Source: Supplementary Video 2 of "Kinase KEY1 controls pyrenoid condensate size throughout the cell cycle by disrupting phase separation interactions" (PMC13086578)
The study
The pyrenoid is a biomolecular condensate in the chloroplast, built from the CO2-fixing enzyme Rubisco and its linker protein EPYC1. The authors use genetics, live imaging, biochemistry and modelling to ask what a candidate protein kinase, KEY1, does to it.

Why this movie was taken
To compare a wild-type cell (left) with a key1-1 cell (right; insertion mutant in the KEY1 gene) around cell division. Cultures were synchronised by a light-dark cycle. Top: EPYC1–Venus (green, maximum projection), which labels the pyrenoid condensate, and chlorophyll autofluorescence (magenta), which shows the chloroplast, as a mid-plane slice for wild type but a maximum projection for key1-1. Bottom: EPYC1–Venus alone as a heatmap, 0 to 100 arbitrary units (black/blue low, white high). Airyscan confocal stacks, 1 µm z-steps, every 90 s. The printed clock runs from -90 to 90 min; 0 min is each cell's first division. Scale bar 5 µm.

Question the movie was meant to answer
How is EPYC1 distributed in the chloroplast over the course of cell division, and does this differ between wild type and key1-1?

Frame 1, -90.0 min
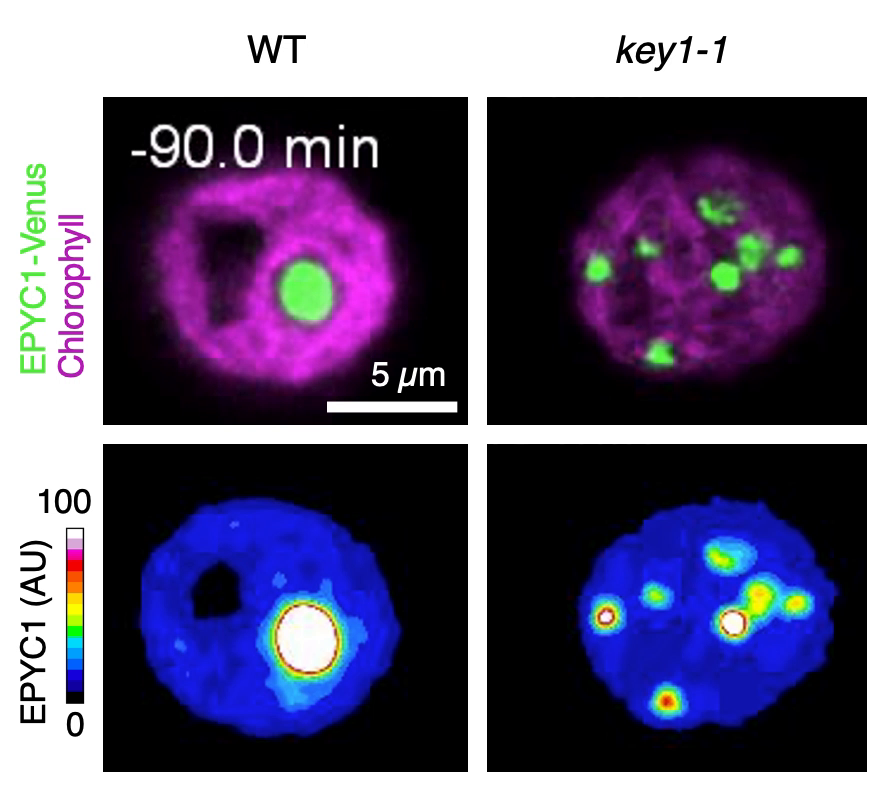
Each cell is a Chlamydomonas with a single cup-shaped chloroplast. In its stroma, the disordered linker EPYC1 binds Rubisco through many weak contacts, and together they condense into the pyrenoid. Concentrating Rubisco there lets the alga feed it CO2, delivered by membrane tubules that cross the matrix. The condensate is liquid-like. Earlier work showed that during division it can be split between daughters, while part of its matrix disperses into the stroma and later re-condenses. Phosphorylating EPYC1 could plausibly weaken its contacts with Rubisco, so removing the candidate kinase KEY1 tests whether this control sets condensate number and drives dispersal at division.

Ninety minutes before first division, the wild-type cell holds nearly all its concentrated EPYC1 in one rounded pyrenoid about 2 µm across, with only weak signal through the rest of the chloroplast. The chlorophyll-free gap beside it is probably the cytosol and nucleus held within the cup.

The key1-1 cell already differs: its EPYC1 is spread over roughly seven smaller condensates, some compact and bright, others irregular or touching. The defect therefore precedes division, suggesting KEY1 also matters in interphase, perhaps by letting small condensates dissolve in favour of one. Leftovers from an earlier division could look the same.

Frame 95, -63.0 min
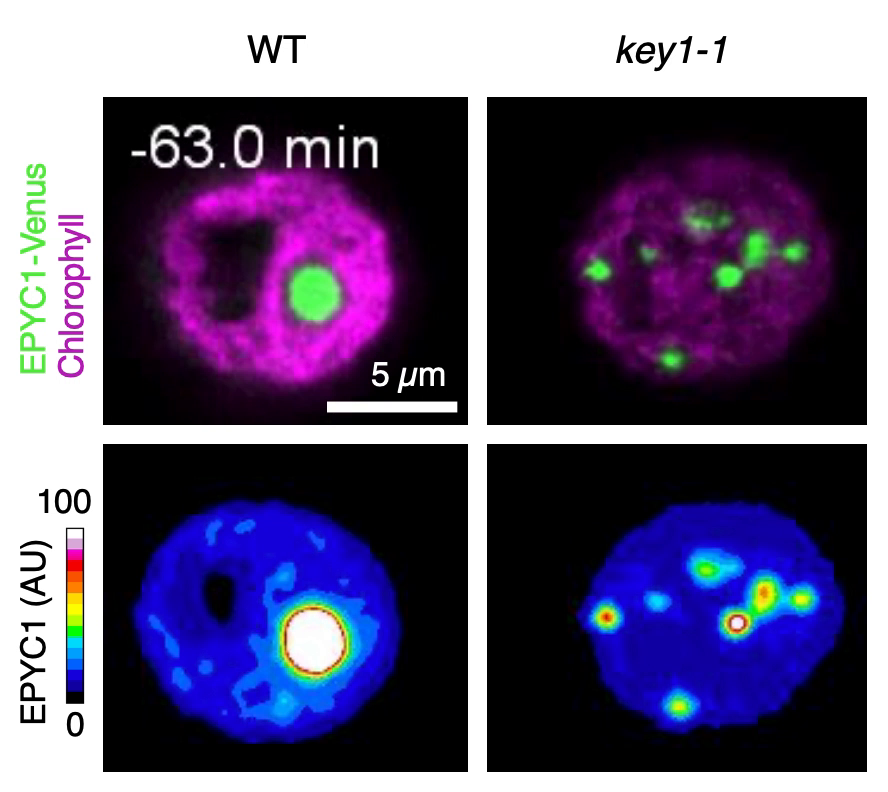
Both cells are still before division and neither reorganises its pyrenoid material. The wild-type cell keeps one rounded pyrenoid, whose signal still exceeds the scale, so a modest loss from its core would be hidden. Faint patches of EPYC1 become more noticeable around it and elsewhere in the chloroplast. They could be small clusters or the first matrix escaping, but the rise is too slight to call dispersal.

The key1-1 cell keeps the same seven or so condensates in nearly the same places; none is seen to merge or vanish in 27 minutes. Even neighbours that seem to touch stay distinct, although in projection they may lie at different depths. Liquid droplets would be expected to fuse or coarsen, so something probably holds them apart, perhaps the thylakoid membranes, or exchange between them is slow. Most condensates dim gradually, but the surrounding stroma does not brighten in return, which fits Venus bleaching better than EPYC1 dissolving.

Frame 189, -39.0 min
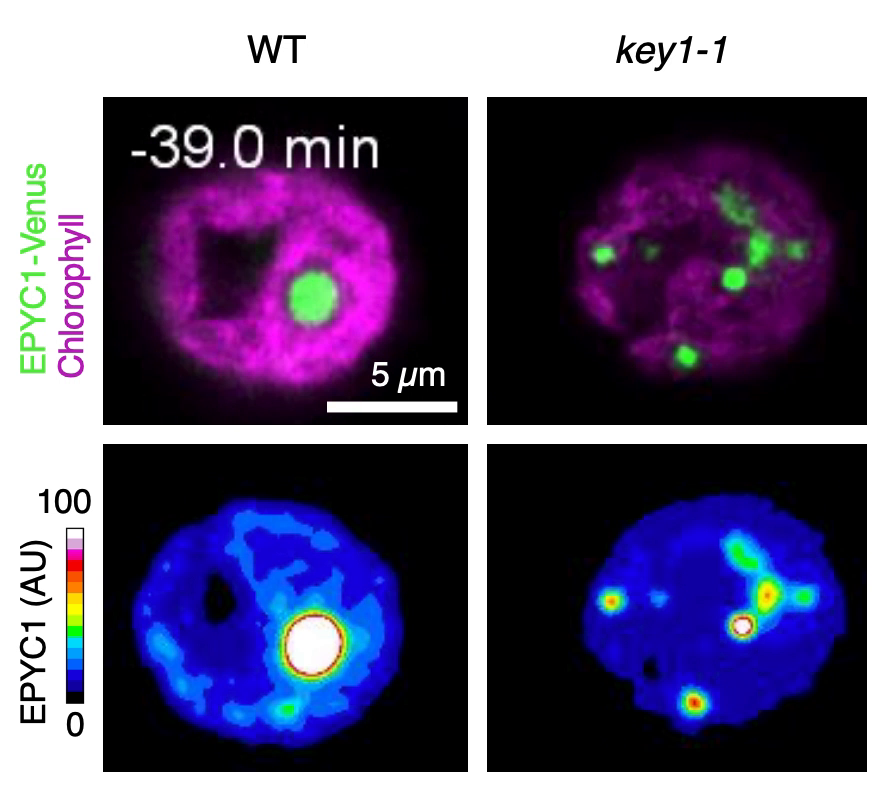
The wild-type pyrenoid probably begins to give up a little EPYC1 before division. Signal outside it rises gradually, spreading from scattered patches into broader zones of the chloroplast, with one small cluster near the cell edge becoming distinct. The saturated core shrinks slightly but stays round and undivided. Bleaching could shrink the core but would not brighten its surroundings, so slow release into the stroma fits better, although new EPYC1 synthesis could also contribute. This is far from wholesale dissolution.

The key1-1 cell shows no comparable rise in its stroma and keeps about seven condensates. The loose, irregular one stretches toward a neighbour and now appears to touch it in projection, without rounding up into one drop. The condensates shift modestly as the chlorophyll-poor gap widens, so the chloroplast is probably reshaping or turning and carrying them along. Their brightness goes up and down with no shared direction: one edge condensate dims, while the one at another edge ends brighter mainly because it was briefly dim at -63 min. Condensates this small, sampled every 1 µm in depth, could fluctuate this way without exchanging EPYC1. The cell's overall EPYC1 signal has almost stopped falling, so steady bleaching is probably not the whole story.

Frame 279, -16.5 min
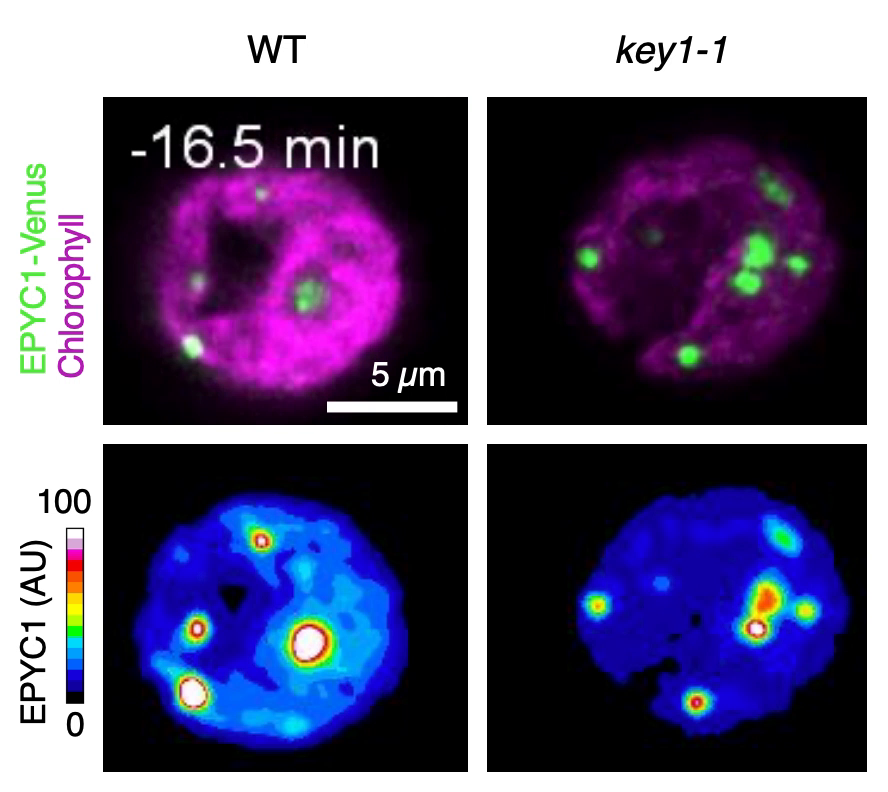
The wild-type cell now dissolves its main pyrenoid, but first it builds new condensates elsewhere. From about -36 min, three small foci appear one after another, far from the pyrenoid, and brighten over minutes. Because EPYC1 is projected through depth, local condensation fits better than drift into focus. Released EPYC1-Rubisco may be supersaturating the stroma there. These foci do not grow from the cluster I noted before, which fades. A fourth droplet appears against the pyrenoid itself at about -36 min, grows as a small sphere joined to it, and is taken in by about -22.5 min; it could have budded out or condensed there, but its slow return to one rounded body is what a viscous liquid would do. The pyrenoid then shrinks quickly, from about 1.6 to 1.1 µm in 6 min, still undivided but with a dimmer, uneven interior, while the stroma brightens. That pairing argues for dispersal over bleaching, perhaps because phosphorylation weakens EPYC1-Rubisco binding.

The key1-1 cell keeps its condensates and its stroma stays dim, so dispersal has not begun. The loose condensate separates again from its neighbour. The chloroplast opens a deep chlorophyll-poor notch, so it reshapes without pyrenoid dissolution.

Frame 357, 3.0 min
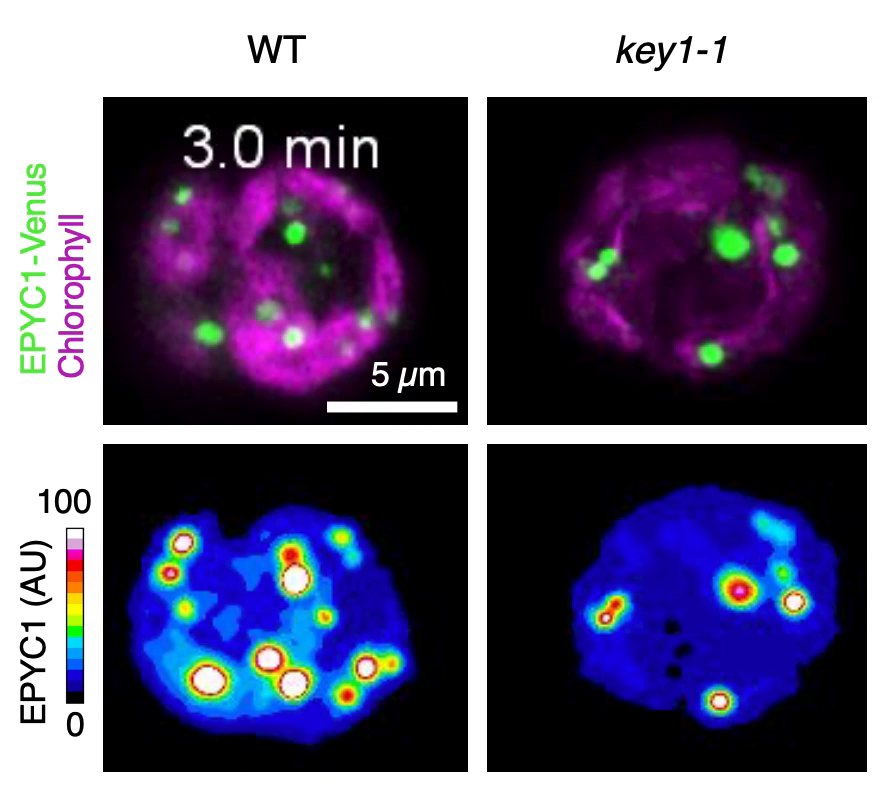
The wild-type cell finishes dismantling its pyrenoid and re-condenses EPYC1 at many sites as its chloroplast cleaves. The pyrenoid shrinks and dims further until, at about -12 min, a furrow cuts into the chloroplast beside it and the remnant resolves into a short row of small condensates, so the last of it probably fragments at the cleavage plane. New foci then brighten in both chloroplast lobes, some growing large within about 3 min, while the stroma dims, leaving about a dozen condensates by 3 min. Released EPYC1-Rubisco is probably condensing again, perhaps as phosphorylation falls. Each daughter thus receives condensed material without an even split of one pyrenoid. Some foci seem to lie outside chlorophyll only because EPYC1 is projected over a single chlorophyll slice.

The key1-1 cell passes its first division with a dim stroma and about seven condensates. Its touching central pair brightens markedly from about -15 min, the dimmer member rising into saturation, then separates at about 1.5 min without fusing. EPYC1 gain is possible, but turning of the chloroplast could also bring the pair closer to the detector. A small focus moves beside the edge condensate, so existing condensates rearrange as the chloroplast reshapes. This supports KEY1 being needed for dispersal.

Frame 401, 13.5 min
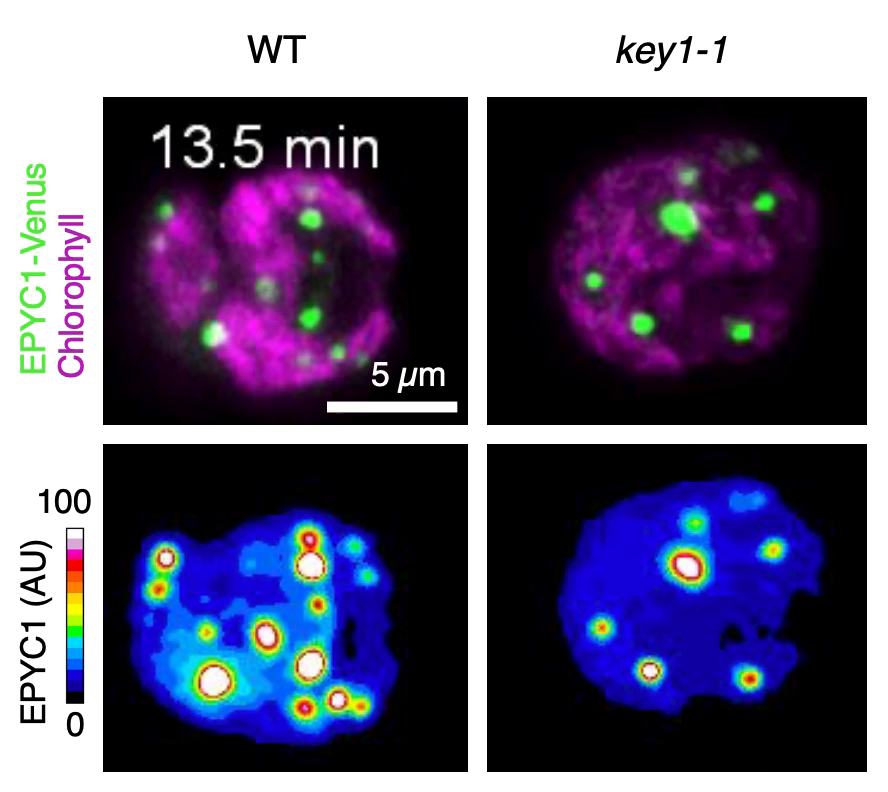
The wild-type cell has moved from rapid re-condensation to a plateau. Its roughly 13 EPYC1 condensates persist with little net change, and the stroma stays patchily brighter than in key1-1, so some EPYC1 probably remains dispersed. Condensates shift as the cleft between the chloroplast lobes becomes clearer. One close pair seems to become one near 9 min but resolves again by 12 min, which suggests contact or overlap in projection rather than fusion. Coarsening back to one pyrenoid per daughter has not begun.

The key1-1 cell still carries about seven condensates in a dim stroma, with no delayed dispersal. Its touching pair parts without merging, from under 1 µm to over 2 µm apart, while most condensates circle in the same direction around the widening chlorophyll-poor notch. The chloroplast is therefore probably turning and reshaping, carrying them along. The largest condensate brightens as the edge one dims. EPYC1 transfer is possible, but turning could also alter how much signal reaches the detector.

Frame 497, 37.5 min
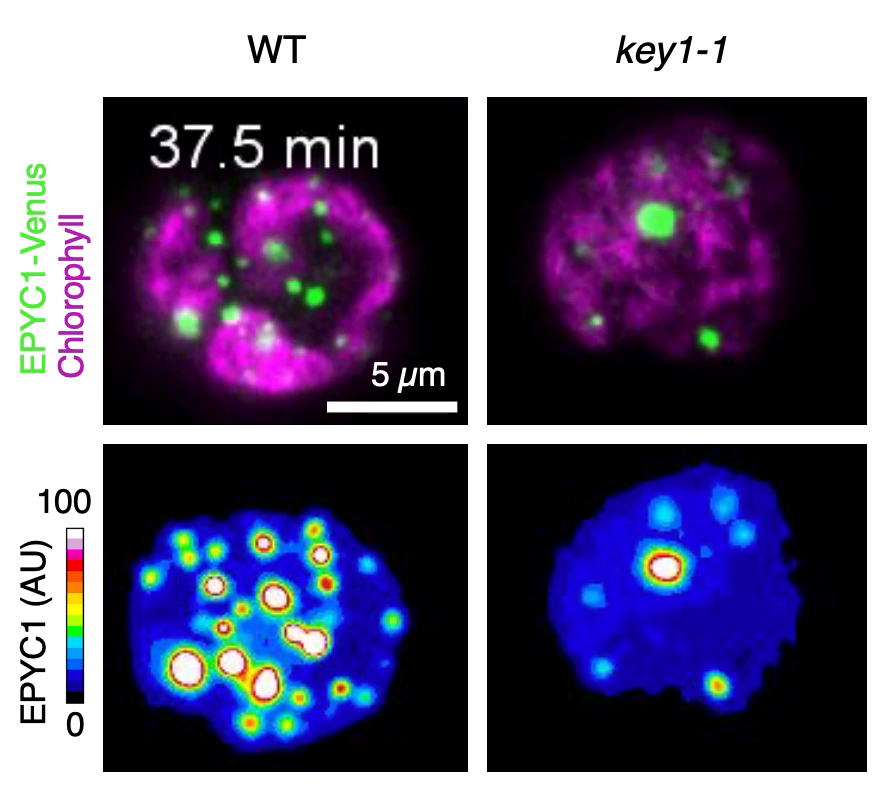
The wild-type cell runs a second, more complete cycle of pyrenoid dissolution and re-condensation. Its condensates shrink from about 18 min and by 25.5 min have dissolved into a bright, uneven stromal haze, which is most dispersed near 28.5 min. A few foci return by 30 min, then over 20 appear across the chloroplast by 33 min and the larger ones grow as the stroma dims. This recovery rules out bleaching as the main cause and shows that EPYC1 was dispersed, not destroyed. The chloroplast lobes separate further meanwhile, which fits a second round of Chlamydomonas multiple fission; in other work each round takes about 30 min (PMC9448001), close to the spacing of the two dispersals here. A kinase pulse opposed by phosphatase could drive each cycle.

The key1-1 cell shows no such cycle: its stroma stays dim and its largest condensate stays saturated. Several smaller condensates are dimmer at the end, one losing about half its signal between 31.5 and 37.5 min. Slow EPYC1 transfer to the largest is possible, but so abrupt a drop in one small condensate fits movement between widely spaced focal planes or turning at least as well, and saturation would hide a gain in the largest.

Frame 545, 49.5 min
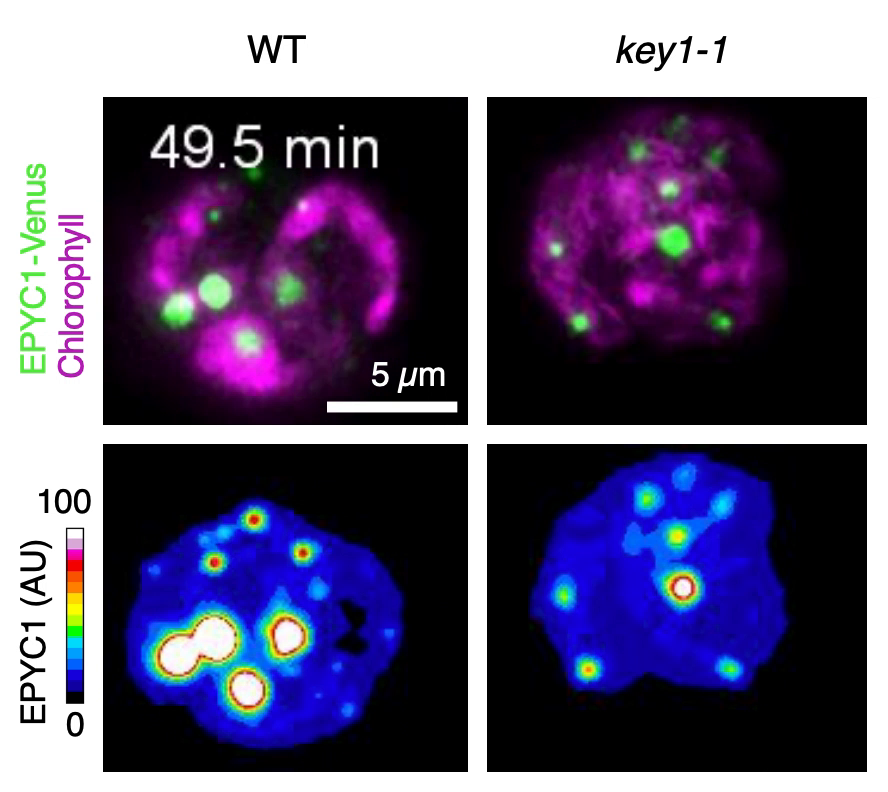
The wild-type cell now coarsens its re-formed condensates, collapsing more than 20 into four large ones and a few small foci in 12 minutes. Many isolated foci fade in place while the large condensates grow, which fits ripening, with EPYC1-Rubisco diffusing from small drops to large ones. The same seems to happen in the central cluster. One neighbour lies against the growing condensate from about 42 min but stays a separate spot and shrinks to a faint speck by 46.5 min. A second comes in from the other side and overlaps the large one at 49.5 min. In the saturated map these look like drops joining and rounding up, but lasting fusion is not shown, although it may contribute. Four large condensates after two apparent division rounds could mean one new pyrenoid per daughter. Two touch without merging, perhaps because they lie in separate chloroplasts.

The key1-1 cell does the opposite: its largest condensate stretches by 40.5 min and resolves into two by 43.5 min, giving about eight. This could be fission, or turning that reveals a hidden neighbour. Several dim condensates also brighten again, the lower-edge one within 3 min, so they were not simply feeding the largest. Its stroma still shows no widespread dispersal.

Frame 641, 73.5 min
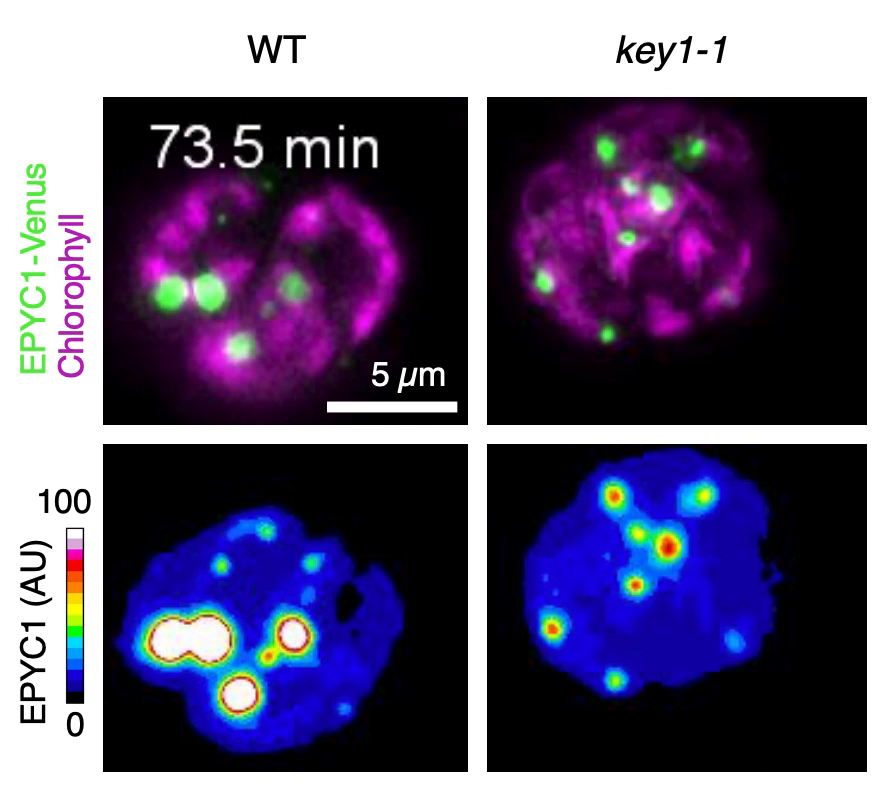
The wild-type cell settles into four pyrenoids, with no third round of dissolution. The four large condensates stay saturated while most scattered foci fade. The touching pair enlarges by about a tenth in area, consistent with continued ripening, but the central condensate shrinks somewhat, so bleaching may also contribute. The touching pair stays two distinct discs for 24 minutes. The droplet taken in by the mother pyrenoid before division rounded up in under 15 minutes, so this supports my suggestion that separate daughter chloroplasts hold the pair apart. A satellite stands clear of the central condensate from 51 min, flares again near 61.5 min, then dims. It is probably one of the small neighbours that overlapped the central condensate at 49.5 min and did not fuse, although budding cannot be excluded.

The key1-1 cell keeps rearranging its roughly eight condensates without converging on one. A focus resolves beside its largest condensate by 61.5 min and brightens, while the largest shrinks and falls below saturation, suggesting fission or EPYC1 transfer. Yet its stroma stays dim, so this is not wild-type-like dispersal. After 69 min, the former largest and a smaller neighbour apparently become one brighter spot, through fusion or overlap. Condensates at the cell edge circle together, so turning could also alter their brightness.

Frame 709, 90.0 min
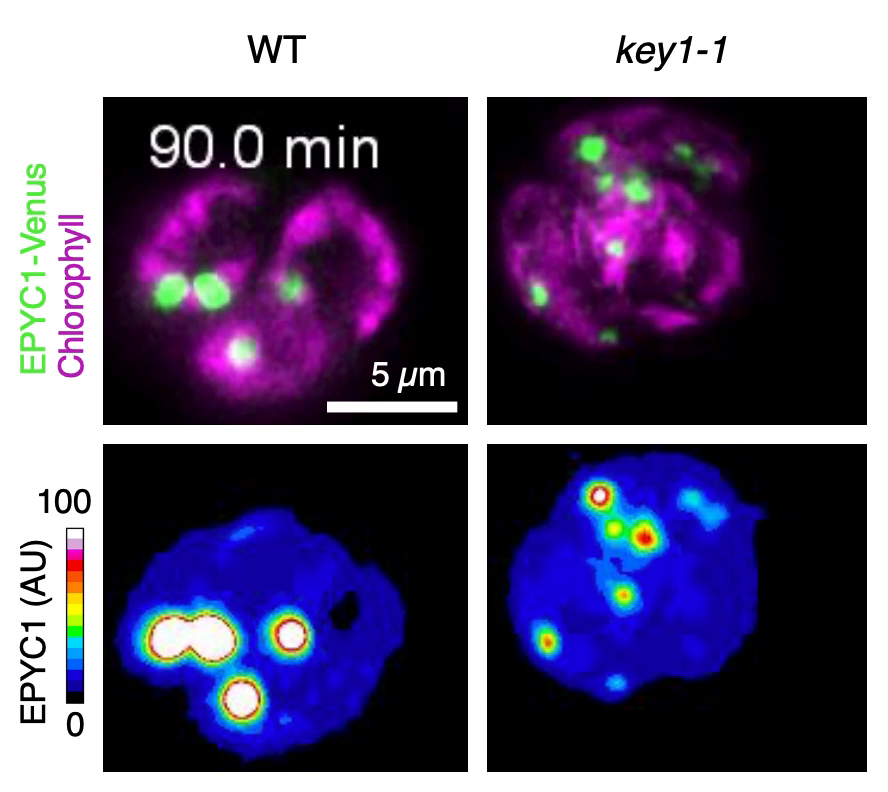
The wild-type cell completes its coarsening. The satellite beside the central condensate dims and draws against it from about 76.5 min and is gone by about 82.5 min, through fusion or dissolution, and the scattered foci fade almost completely by 90 min. Four saturated pyrenoids remain, the touching pair still unmerged, in a dim stroma. This fits ripening within each daughter chloroplast, ending with probably one pyrenoid apiece.

The key1-1 cell remains uneven, with about eight condensates and no dispersal. The condensate in its upper lobe brightens to saturation, while the nearby loose one fades and resolves into two faint patches, and another at the opposite edge nearly disappears. Slow EPYC1 transfer is possible, but the left-edge condensate brightens and then dims again, so turning may contribute. The largest condensate and its small neighbour blend near 82.5–84 min, then resolve again by 85.5 min, arguing against lasting fusion. As chloroplast lobes become more distinct, the right one holds little bright EPYC1, suggesting that without dissolution and re-condensation, inheritance may be unequal.

